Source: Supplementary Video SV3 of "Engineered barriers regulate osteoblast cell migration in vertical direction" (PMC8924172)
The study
The authors mould transparent silicone (PDMS) platforms carrying barriers of different heights and sidewall slopes, with surface patterns that guide cells towards them. They culture MC3T3-E1 mouse osteoblast cells on these platforms and film how the cells behave when they meet a barrier.

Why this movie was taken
It belongs to the part on barriers with sloped rather than vertical sidewalls. Two panels: (a) a 10 µm tall barrier with an 18° sidewall (about 35 µm long); (b) a 10 µm tall barrier with a 40° sidewall (about 12 µm long). In (a) labels mark the barrier top (left) and the bottom surface (right); (b) has no such labels but appears to be arranged the same way. The stripes are a grating, 1 µm thick, 5 µm wide with 5 µm spacing. Greyscale time-lapse on an upright microscope; no fluorescent marker is mentioned for the time-lapse. One image every 5 min; printed clocks start at 0 min and end at 445 min in (a) and 415 min in (b). Scale bars 20 µm.

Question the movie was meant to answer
How do cells move and change shape when they meet a sloped sidewall, and does this differ between the two slopes?

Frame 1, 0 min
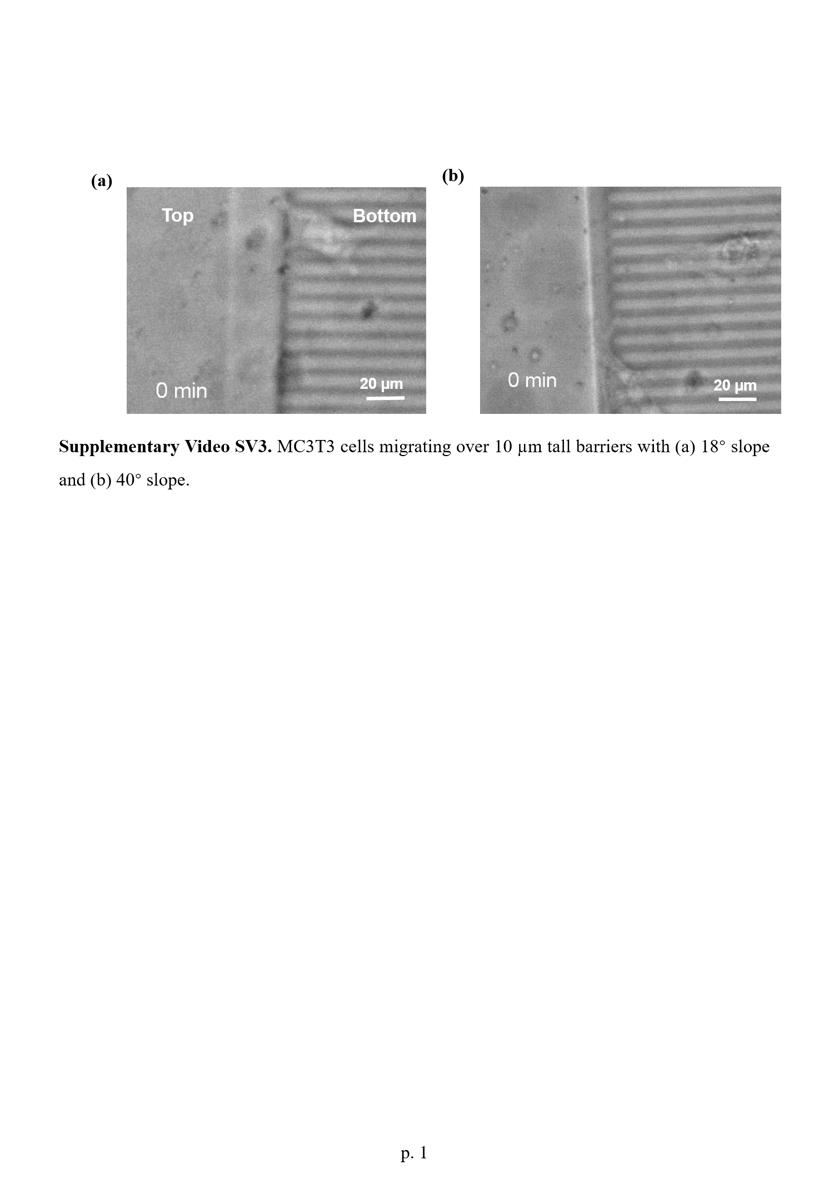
MC3T3-E1 osteoblasts, precursors of bone-matrix-depositing cells, crawl by pushing out an actin-driven lamellipodium, anchoring it through integrin adhesions and pulling the body forward with myosin contraction. On gratings, adhesions and stress fibres in many adherent cells line up with the ridges, so protrusion persists along that axis. Here the grating runs straight into the barrier and should steer cells toward it. The test comes at the foot of the slope, where a cell must bend its front and actin cables upward through 18° or 40°, then bend over the convex upper edge. The gentler ramp is about as long as a spread cell's front, whereas the 12 µm one probably makes a cell span both bends at once.

At the start, cells are just meeting both slopes. On the 18° side, one osteoblast has its thick body on the grating, with two front corners at the foot of the ramp and a tapering tail along the ridges. On the 40° side, one with a granular, thick body sits well back from the slope, drawn out roughly along the ridges, while another is already at the foot and puts short, finger-like processes along it and onto the sidewall; its smooth curved margin suggests a membrane edge under tension. Dark ovals on the 18° incline have no cell outline around them and may be marks on the silicone. Thin lamellae barely contrast without a label, and one frame cannot show direction of travel.

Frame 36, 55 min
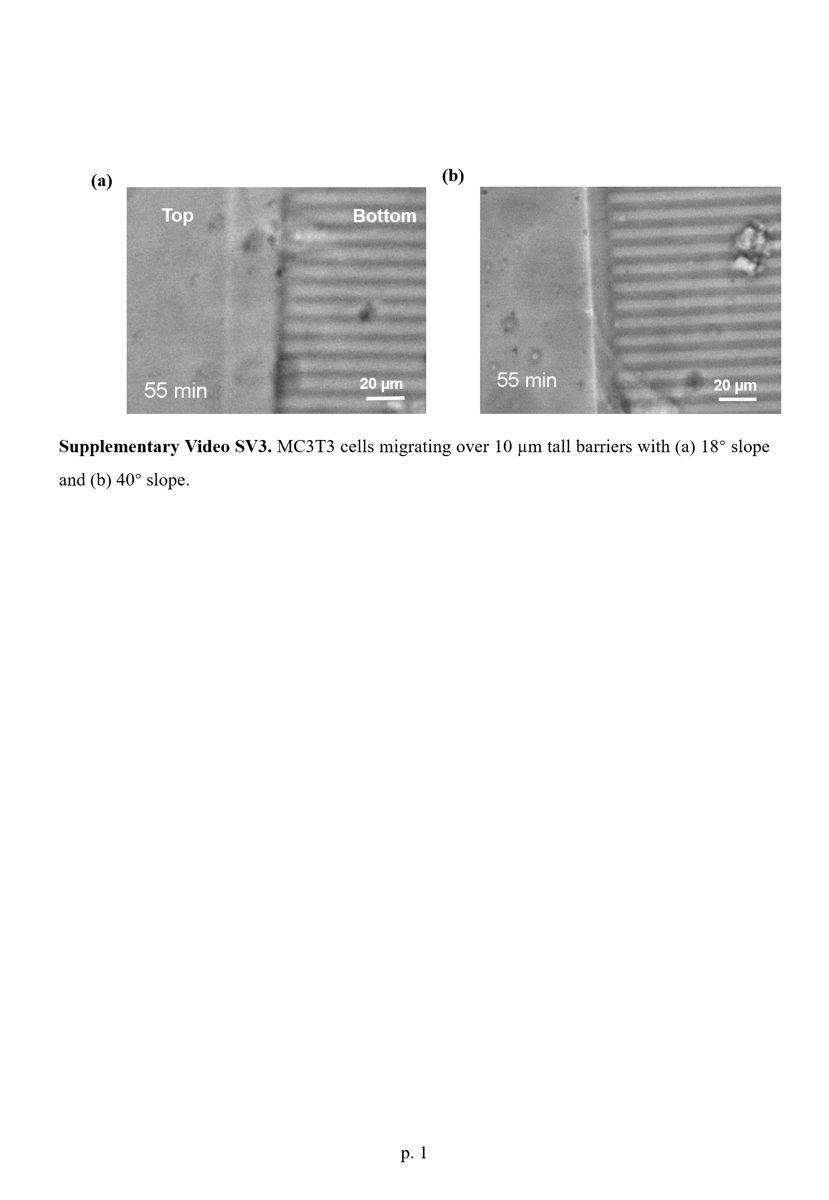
Osteoblasts now test both slopes with their fronts. On the 18° side, the cell at the foot pushes a thin, ruffling lamella onto the ramp: ruffles stand about 15 µm up the incline by 30-40 min, and by 55 min the leading end of the thick body follows across the concave bend. Most of the body is still on the grating and narrows to a tail along the ridges, so the front probably bears traction before the rear yields. The concave bend has not stopped it.

On the 40° side, the cell at the foot has spread up the short sidewall. From about 25 min, its thin, smooth edge runs from the grating to the upper rim, probably a contractile actin arc held taut between adhesions at both levels, and by 50-55 min its tip just grips the rim. Its body remains low. A second cell appears to lie against it at the foot and holds a fine process roughly 15 µm onto the top, so the steeper slope can be spanned even by a thin extension.

The cell farther back retracts and rounds by 35 min, then becomes two refractile lobes by 40 min. This is probably mitosis, with daughters separating across the ridges; smaller fragments beside them could be cortical blebbing, though apoptotic fragmentation isn't excluded until they respread.

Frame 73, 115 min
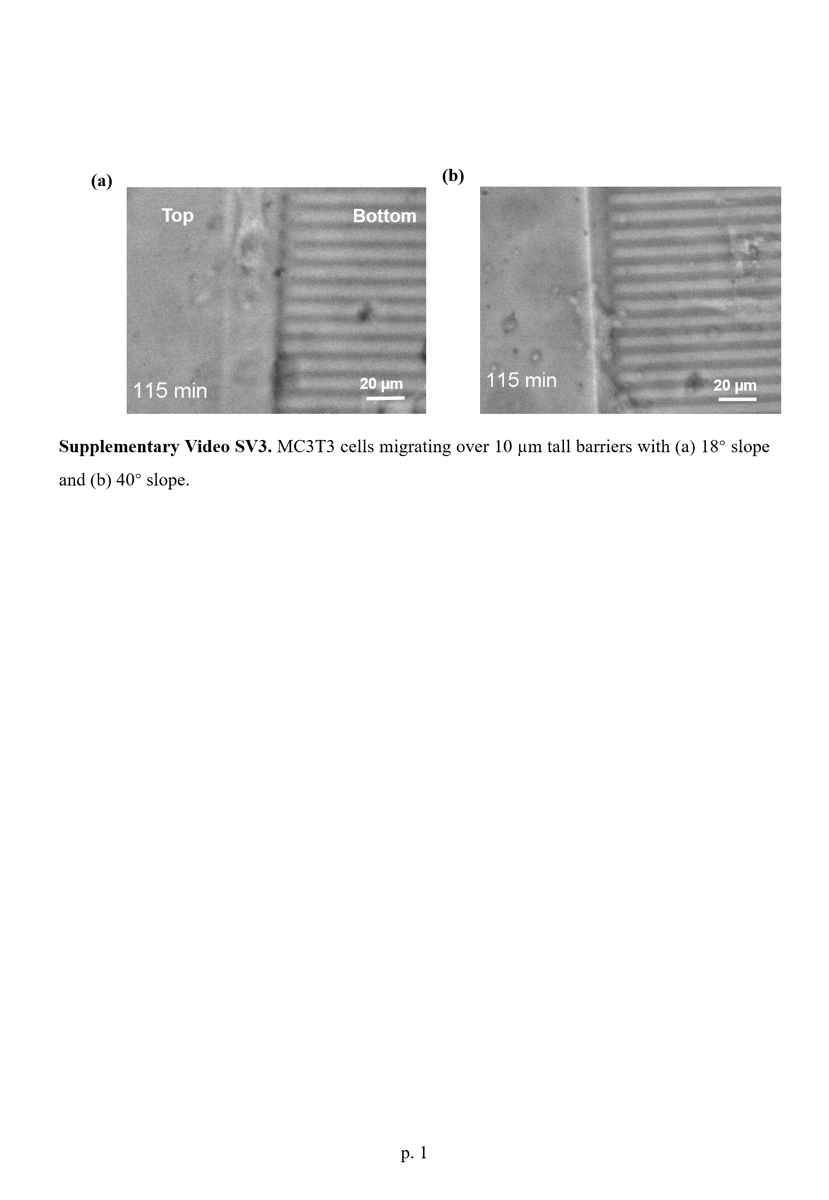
Both climbing osteoblasts have moved their bulk onto the slopes, and both turn lengthwise along them. On the 18° ramp, the tail stays stretched along the ridges until 90 min and is gone at 95 min, when the whole body lies on the incline, elongated parallel to the foot and running out of view at one end. This abrupt step suggests that myosin tension built until the rear adhesions let go. By 110-115 min a thin process reaches about 15 µm past the upper edge, so its front has already rounded the convex bend.

On the 40° side, the taut arc gives way between 65 and 70 min: the cell contracts into a thick bulb at the foot on a neck still held at the rim, then is drawn up and stretches about 40 µm along the sidewall from 75 to 110 min. In both cells, lying lengthwise probably spares stress fibres from bending across the edges; movement along sloped sidewalls is a recorded choice of this cell line on similar steps (PMC13413221). A second cell follows close behind at the foot. By 115 min, the climber's short protrusions reach over the rim and back toward the grating, so its direction looks unsettled.

The two refractile lobes flatten from 75 min and respread as separate cells, one a spindle along the ridges and one angular, which strongly favours division over apoptosis.

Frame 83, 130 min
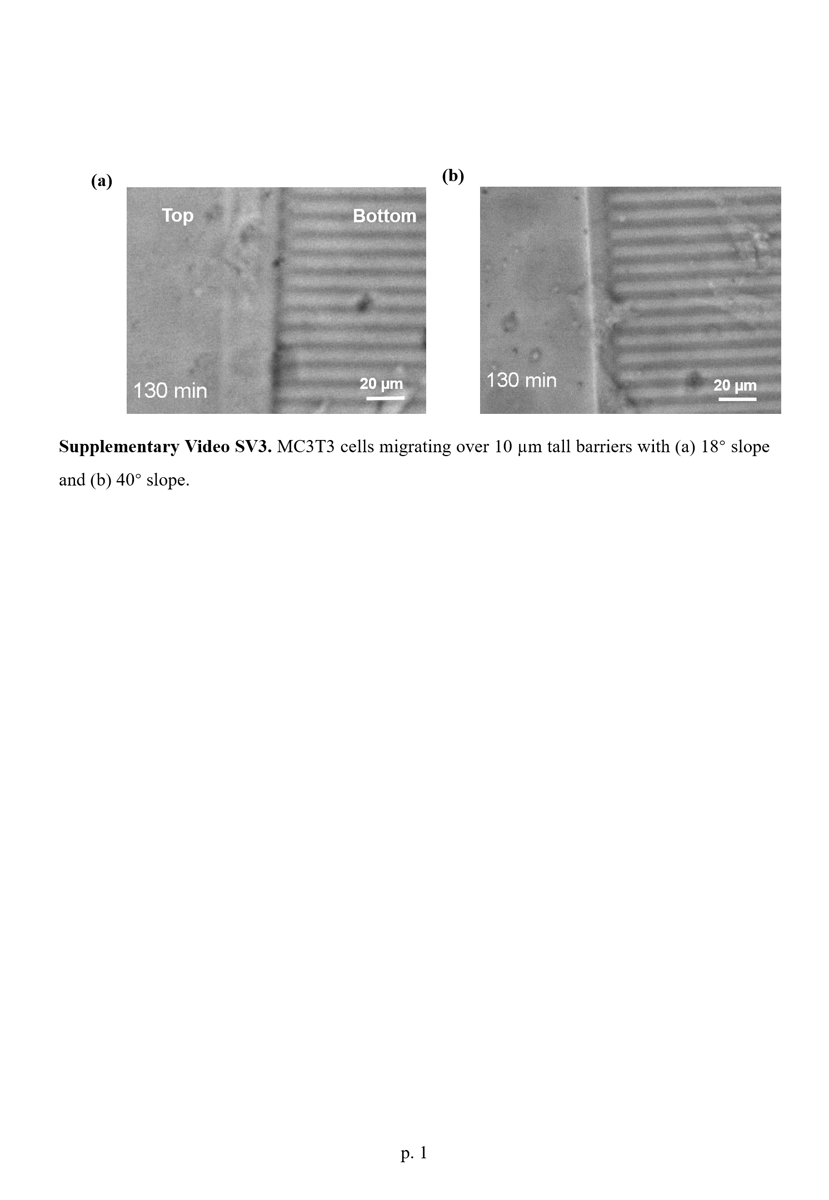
On the 40° side, the osteoblast gives up its lengthwise posture and now straddles the slope, with competing protrusions at its two ends. By 120-125 min, a fan-shaped lamella grips the top about 10 µm past the rim while granular cytoplasm gathers on the sidewall and a second process pushes onto the grating. By 130 min, that lower process reaches slightly farther along the ridges, about 12 µm past the foot, while the upper fan is thinner but still holds the same ground. Two fronts pulling in opposite directions would give such a tug-of-war, with the grating still offering attractive anchorage. The second cell touches its rear along the sidewall, so the neighbour may also influence which way it turns. The lengthwise layout was brief here, which weakens my idea that it was a stable way to avoid bending stress fibres.

On the 18° ramp, the cell keeps its lengthwise layout. Its leading tip creeps farther along the incline, parallel to the foot, while a forked lamella stays anchored about 15 µm past the convex bend. It is therefore exploring along the slope and over the edge at once.

The daughters keep respreading, with thin margins widening around the still-granular upper one, further supporting mitosis.

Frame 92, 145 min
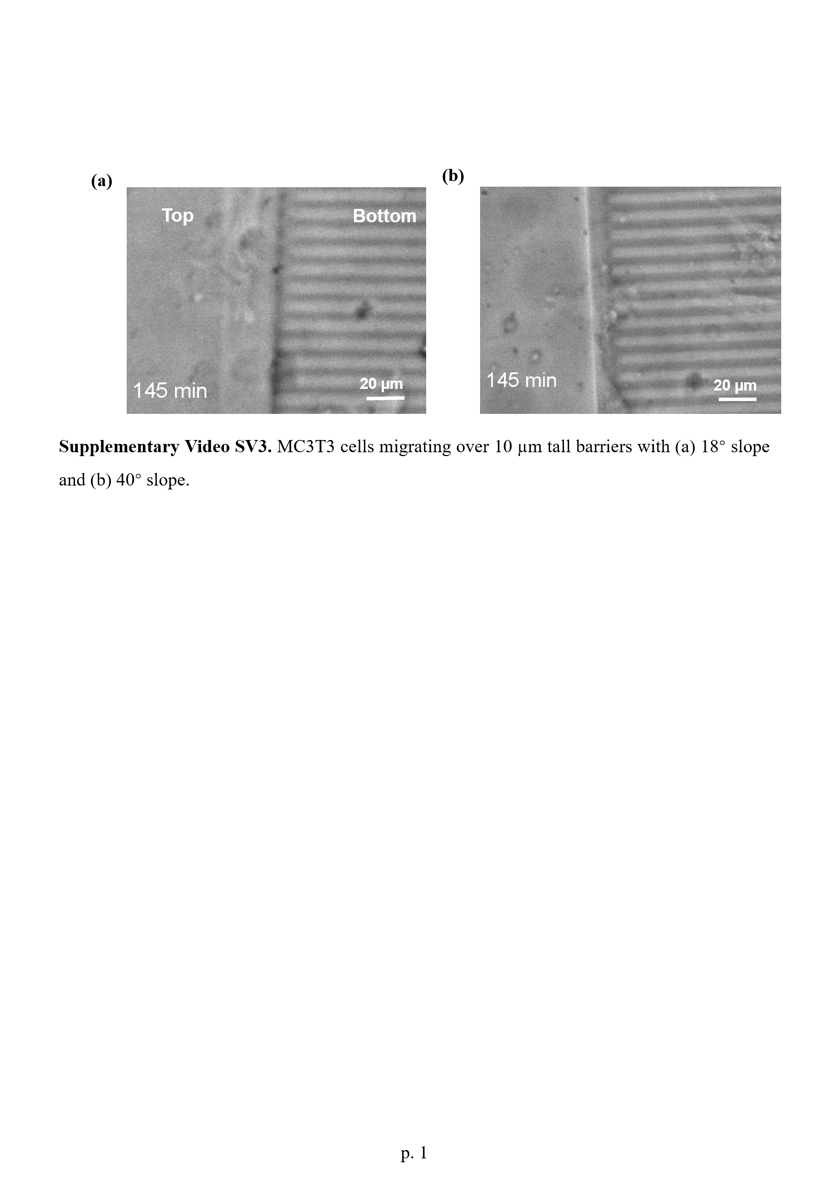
The osteoblast on the 40° slope extends its upper front without committing its body. At 135-140 min a narrow lamella reaches about 20 µm or more past the rim, twice as far as ten minutes ago, and it holds there at 145 min. The bulk stays on the sidewall and foot, and the single broad process on the grating gives way to several short spikes along the same edge. Probably the adhesions on top are maturing enough to support a longer protrusion, while numerous small contacts on the ridges still resist myosin pulling the rear in. The cell has not crossed.

On the 18° ramp, the cell remains lengthwise on the incline and spreads a two-pronged lamella over the convex bend, about 15 µm onto the top. A concave edge between the prongs suggests tension between separate adhesions. Its leading tip along the ramp also advances by several micrometres. Its front leads while the thick body lags, as in much mesenchymal migration.

The daughters continue to spread: the lower one lies along the ridges with its narrow end toward the slope, while the upper begins to draw out obliquely.

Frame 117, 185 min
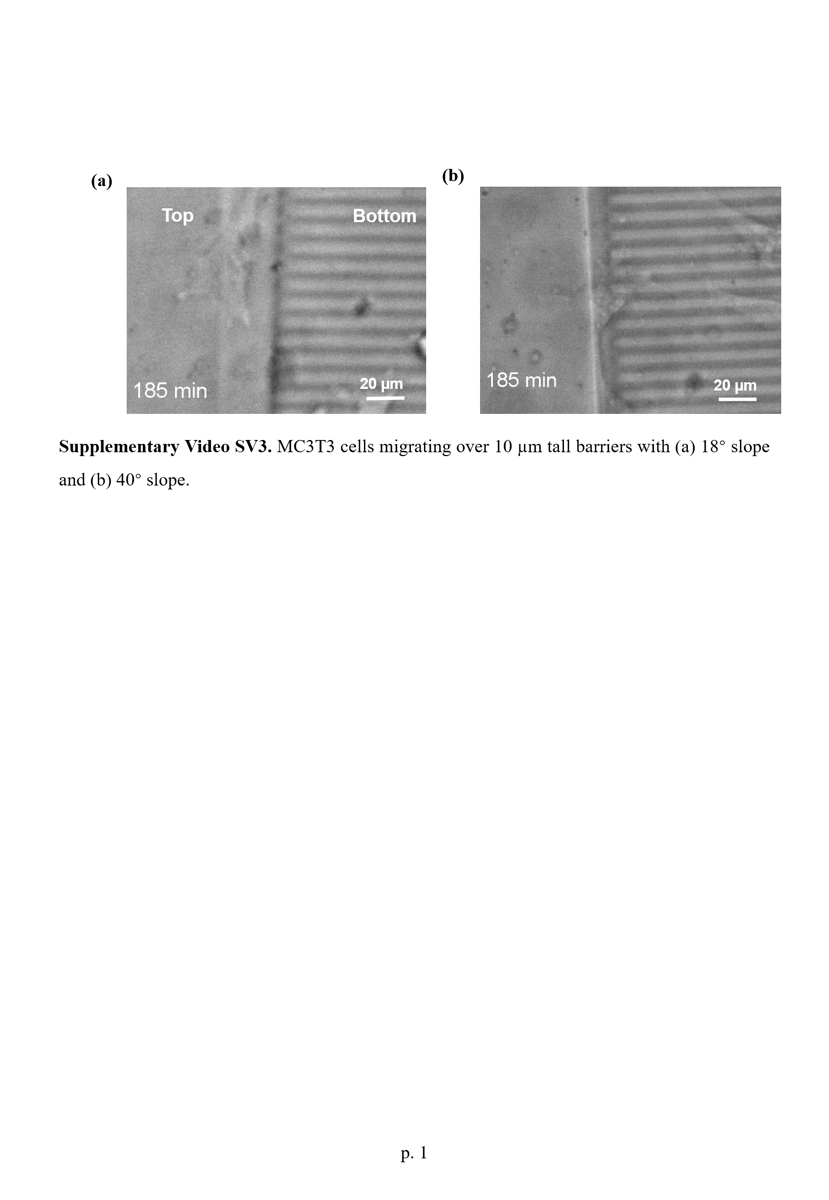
The osteoblast on the 40° slope grips the top and explores the grating at the same time. From 150 to 170 min its forked upper process reaches about 23 µm past the rim, while the body tilts across the sidewall with a straight lower margin running obliquely from rim to foot, probably actin cables under myosin tension between adhesions at both levels. From 160 min, several thin processes also push along the foot and onto the ridges. By 185 min the body is a compact wedge on sidewall and foot, with the upper process still there but reduced to a thread. Its search has therefore shifted toward the grating, though it has not yet let go above. The second cell remains attached to its rear by a narrow, curved extension along the sidewall.

On the 18° ramp, the cell still straddles the convex bend lengthwise. Its body narrows and lengthens along the incline, and its pronged lamella now reaches about 23 µm onto the top without a clear body crossing. Thick, refractile cell material appears on the grating below.

One daughter stays along the ridges while the other spreads thin, with long, straight margins oblique to them, further favouring mitosis and showing that the grating does not fully dictate their shape.

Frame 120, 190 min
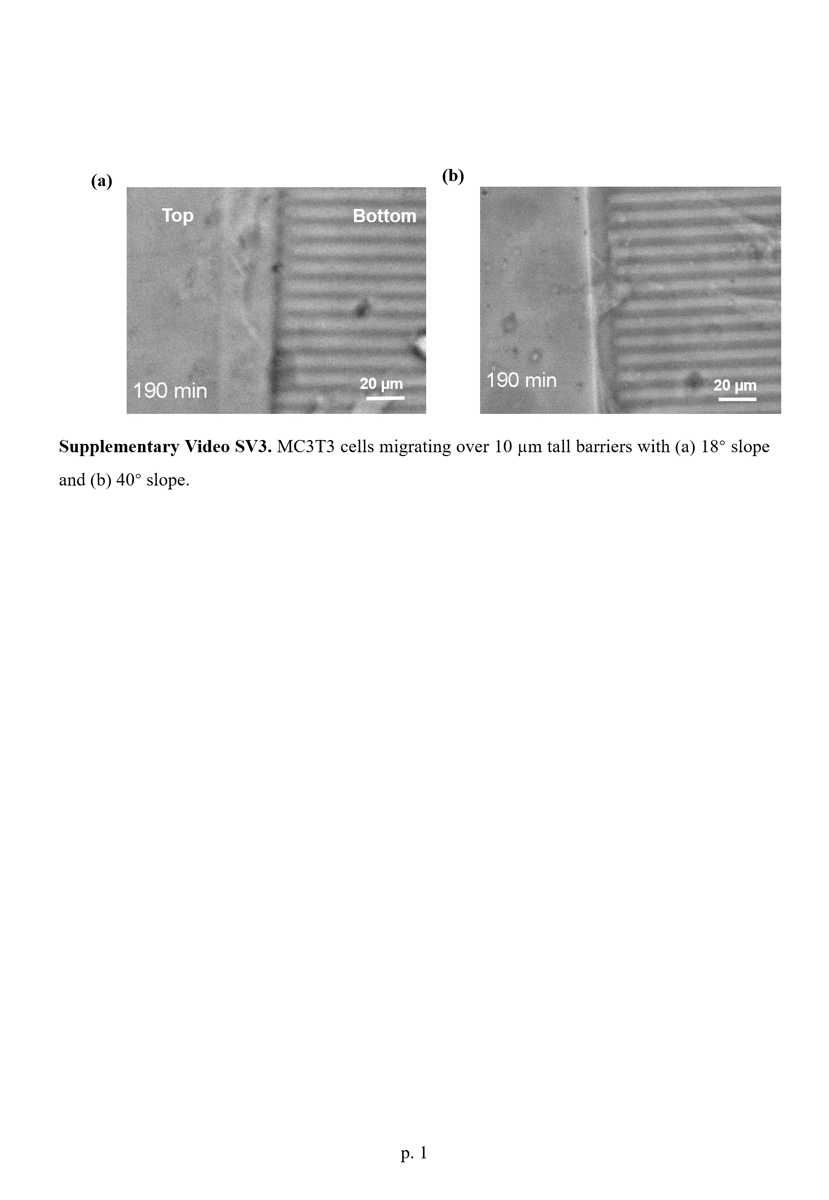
The osteoblast on the 40° slope starts to give up the top. Its upper thread shortens in these five minutes from about 25 to 15 µm past the rim, while a thin process on the ridges stays out about 25 µm beyond the foot and others point along the concave corner. The body remains a compact wedge on sidewall and foot with a straight, oblique lower margin, which suggests that myosin tension still links the two levels. A long, thin extension that keeps no cytoplasm flowing into it is probably poorly anchored and easily withdrawn. The tug-of-war is therefore tilting toward the grating, although a short hold on top remains.

On the 18° ramp, the cell shows little change: its spindle-shaped body lies along the incline, its leading tip edges farther along it, and its lamella keeps its place past the convex bend. The lack of withdrawal there tells us that this upper foothold is the steadier of the two. The daughters stay spread with no clear change.

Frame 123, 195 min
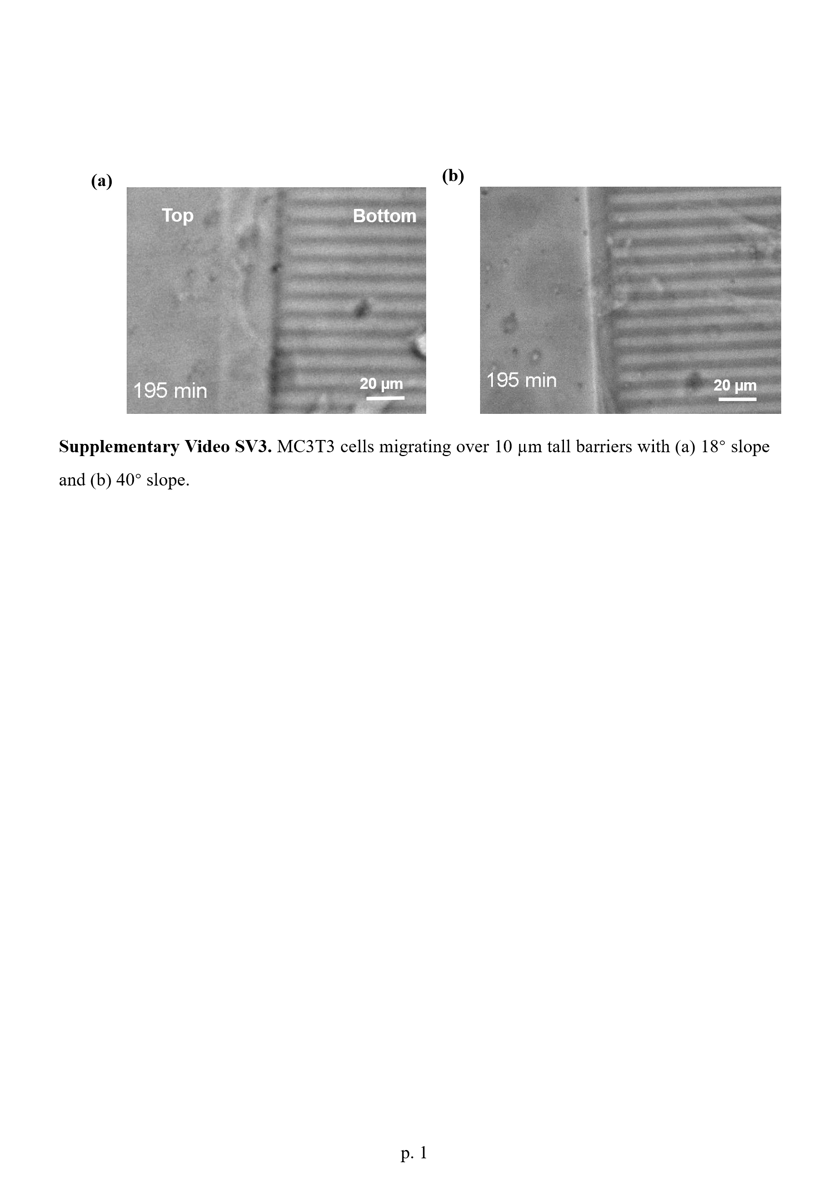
The osteoblast on the 40° slope withdraws almost entirely from the top. Its upper thread has shrunk to less than 10 µm past the rim, and the body, still a compact wedge with a straight lower margin, sits on the sidewall and foot. Meanwhile, its process on the ridges holds about 25 µm beyond the foot and ends in a thick, bright tip, probably a ruffle where a new front is being built. Smaller processes grip along the concave corner. The upper adhesions have probably failed or been dismantled, leaving those on the corner and grating to bear the load. The grating is winning the tug-of-war for now.

On the 18° ramp, the cell keeps its spindle body on the incline and its angular lamella about 24 µm past the convex bend, with no clear change. Holding that ground while the 40° cell lets go shows how differently these two cells are behaving at this stage, though one cell on each slope can't assign the difference to the angle. The daughters remain spread.

